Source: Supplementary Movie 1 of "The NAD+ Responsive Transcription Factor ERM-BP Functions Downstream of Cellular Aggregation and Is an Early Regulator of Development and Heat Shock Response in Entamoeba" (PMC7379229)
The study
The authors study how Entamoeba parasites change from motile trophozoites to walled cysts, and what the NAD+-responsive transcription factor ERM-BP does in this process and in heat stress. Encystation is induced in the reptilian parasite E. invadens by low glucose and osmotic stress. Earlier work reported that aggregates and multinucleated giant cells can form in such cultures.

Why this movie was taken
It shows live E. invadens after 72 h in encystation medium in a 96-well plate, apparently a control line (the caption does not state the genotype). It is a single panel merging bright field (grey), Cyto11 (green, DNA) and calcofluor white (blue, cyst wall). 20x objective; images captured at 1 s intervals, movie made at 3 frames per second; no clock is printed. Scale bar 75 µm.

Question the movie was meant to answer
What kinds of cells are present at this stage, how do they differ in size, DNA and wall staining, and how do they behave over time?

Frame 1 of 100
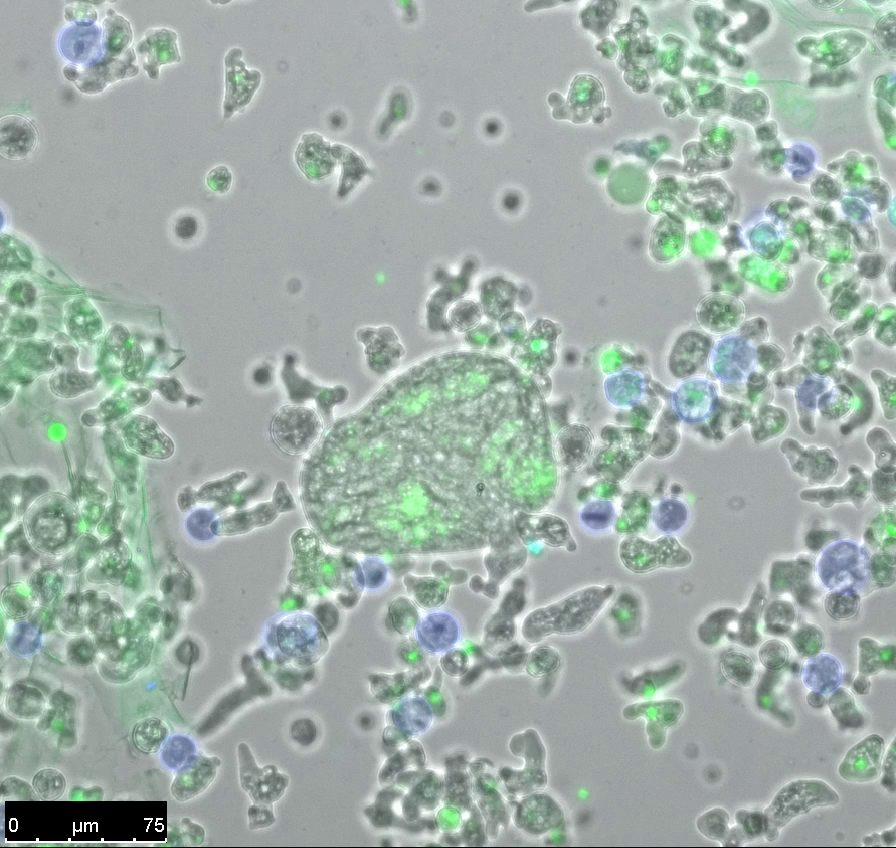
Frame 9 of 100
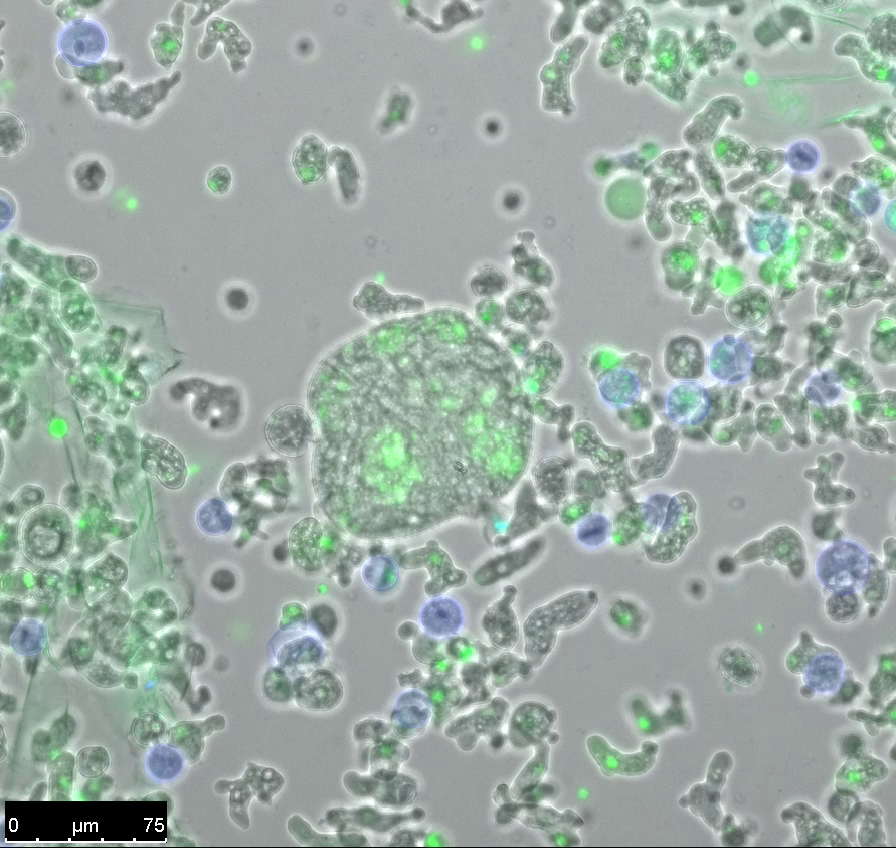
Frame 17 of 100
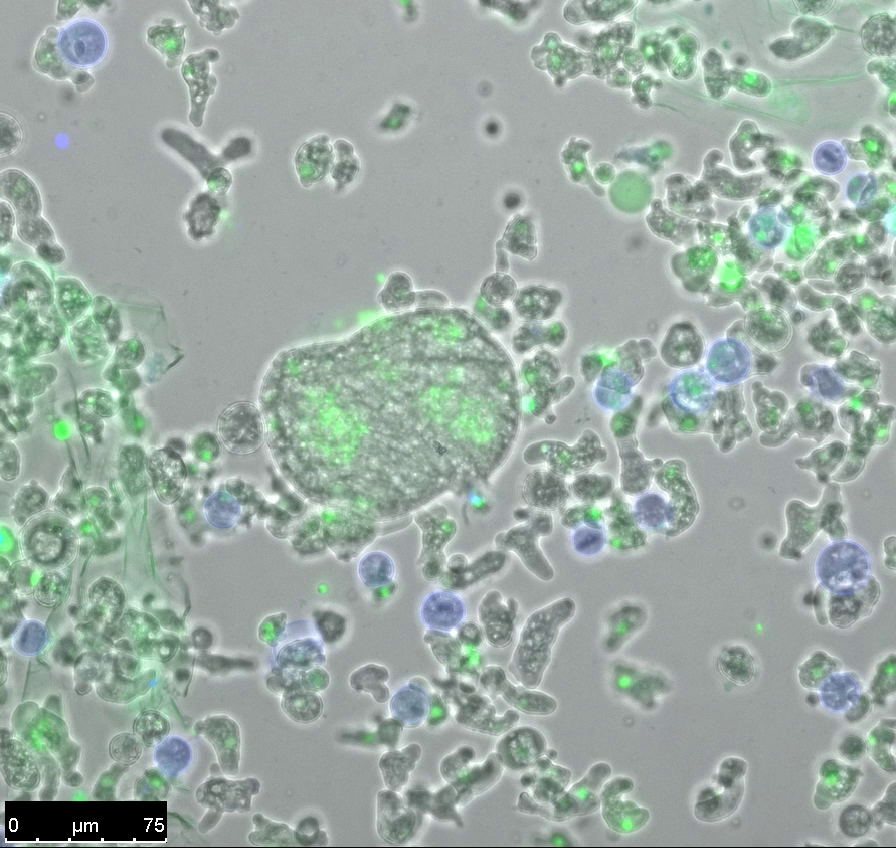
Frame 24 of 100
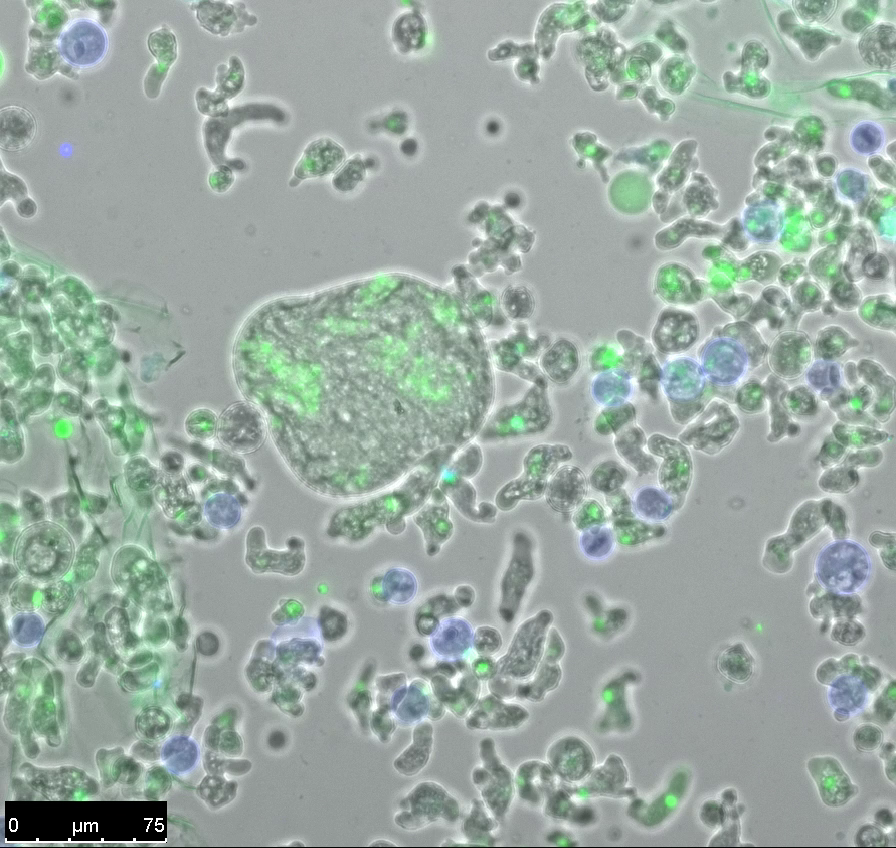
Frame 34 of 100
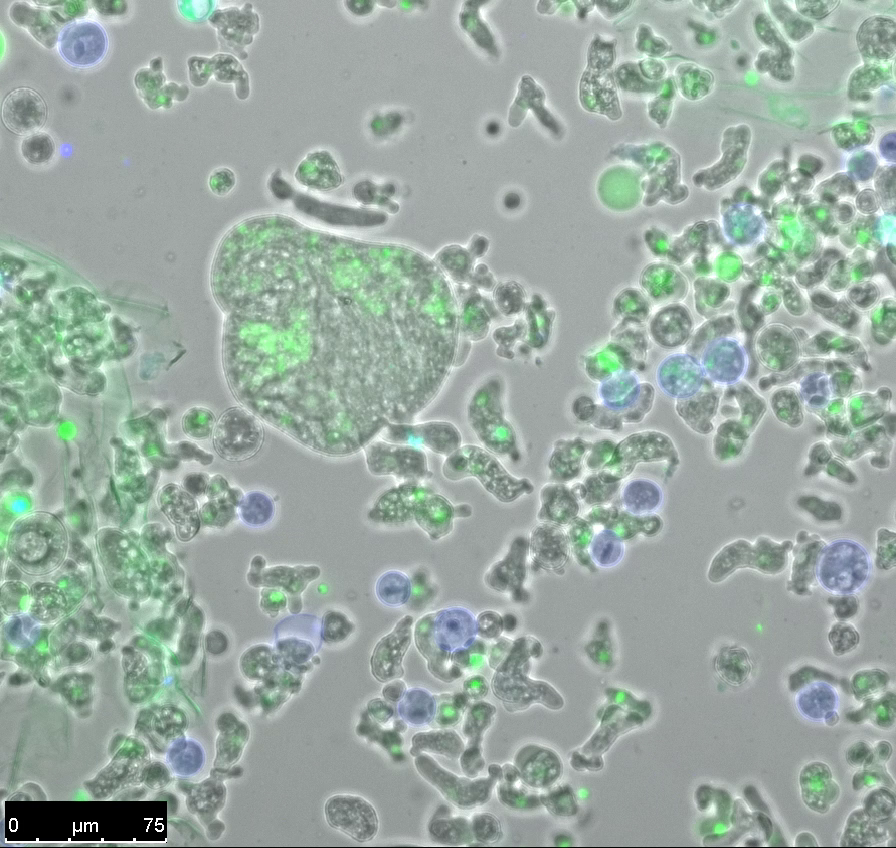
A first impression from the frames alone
The giant cell advances in near-periodic bursts while its rear withdraws more evenly. Seen: broad lobes open in 1-3 s, separated by stalls, with roughly 6 s between bursts, and small neighbours do not share the beat. The rear and its attached particle keep moving over longer windows. Inference: a cell-autonomous mechanical cycle in which contraction loads the cortex, local yielding releases a bleb, and the cortex heals. Successive lobes open at different margin sites, so timing and direction may be controlled separately. About ten cycles from one cell is a small sample.

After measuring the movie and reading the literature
A giant amoeba crawls in whole-cell jolts
One fused, many-nucleus Entamoeba cell about a tenth of a millimetre wide moved in 14 jolts with near-stillness between them, its rear largely moving in the same jolts; the spacing was near-regular (about 5-6 frames) only in the first half, and a second giant cell flowed smoothly.

Two results limit this finding. The regular beat does not hold through the movie: intervals are even up to frame 41 (CV 0.23, p=0.007) but not afterwards (CV 0.48, p=0.31). And the other movie's giant does not jolt: 0 of 50 frames behind its leading tip exceed 1.5 times the median motion.

What survives is striking in one cell. When reptile Entamoeba are pushed towards forming cysts, some fuse into huge many-nucleus cells. The source paper counts these but does not analyse their movement. The Movie 1 giant, about 106 µm across, crosses the field in 14 jolts in frames 1-77. Outlining it shows that 30% of frames hold 96% of newly covered area. A broad lobe opens by up to about 22 µm in one frame, granules and nuclear clusters rush in, and the cell nearly stops.

Over all 13 intervals the spacing averages 5.3 frames and is more regular than random spacing with a short dead time (p 0.0001-0.008 across thresholds), but only 8 of 13 lie between 5 and 7 frames. These tests were chosen after viewing. 'Bursts with a recovery time' is safe; 'clock' is not.

The jolts are not an imaging rhythm. Sampled drift is zero, and none of 239 surrounding patches reaches the giant's six-frame index.

The claim of an evenly withdrawing rear needs narrowing. Area lost and gained rise together (r=0.96), and 70% of rear movement falls in burst frames, against 85% for the front. A small creep remains between bursts. The attached particle looks smoother partly because fluorescence often shows a burst one frame before bright field.

The best reading is a contractile, pressurised cell whose cortex repeatedly yields and recovers. This is inference: no cortex marker, myosin inhibition or pressure measurement is available. Burst size is not significantly linked to the preceding wait (r=0.49, p=0.09), so loading is not demonstrated. Seconds are uncertain too, since the nominal interval implies 2.4 µm/s, well above the published 0.66 µm/s.

The nearest paper opened, PMC6079502, reports fast directed giants under confinement; what is added is the jolting and front-rear coupling. Oscillatory pressure-driven blebbing is known in other cells (PMC4632591, abstract). I score it as a new case of a known kind, from one cell.

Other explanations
1. Bursts with a short dead time and no clock, about 50% for the timing alone: for, second-half p=0.31, 8 of 13 intervals within 5-7 frames, tests chosen after viewing; against, pooled p=0.0001-0.008. This is compatible with the pressure-release explanation of each jolt.
2. Acquisition or stage cycling, about 3%: against, zero sampled drift and no neighbour beat.
3. Jolts triggered from outside (crowding, tether, contact with the left aggregate), about 12%: against, bursts occur from frame 3, before the aggregate is reached, into open medium; for, neighbours crowd the rear.
4. Actin-driven pseudopods in place of cortex rupture, about 15%: not excluded without a cortex marker; sudden inrush favours pressure.
5. An independent, even rear motor: disfavoured, 70% of rear movement is in burst frames.
CLOCK CAVEAT: the 1 s interval is nominal. At 1 s the path speed is 2.4 µm/s, 3-4 times the published 0.66 µm/s for confined giants, so the true interval may be longer; use frames.

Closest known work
PMC6079502 (opened by passages) is the nearest opened: E. invadens giants, 0.15 µm/s in medium and 0.66 µm/s and directional (0.77) under confinement, cortical actin, suggested chimneying. Same: fast directed giant (here 0.94). Left as new: resolution of that movement into whole-cell jolts with front-rear coupling; no bursts appear in the passages read.
PMC4632591 (abstract only): pressure-driven oscillatory blebbing, in other cells, with retracting blebs.
PMC5532237 (abstract only): bleb sites predicted from cell shape in Dictyostelium.
PMC7007555 (abstract only): compression switches Dictyostelium to blebs.
PMC9986612 (abstract only): pressure-driven locomotion in Amoeba proteus.
Recalled, not verified: Brugués et al. 2010 and Maugis et al. 2010, saltatory or oscillatory bleb motion of E. histolytica in micropipettes. A guessed id did not open; searches did not find them.

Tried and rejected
Sustained period: failed in the second half. Load-and-fire size relation: not significant. Particle as independent proof of an even rear: undermined by channel timing. Repeat in Movie 2: negative. Texture segmentation failed; first contour tracker lost lobes after frame 30; a check gave no output. Neighbour speed as a clock: dominated by immobile objects, not used. Corrupt frames 78-80 and 95-97 discarded.

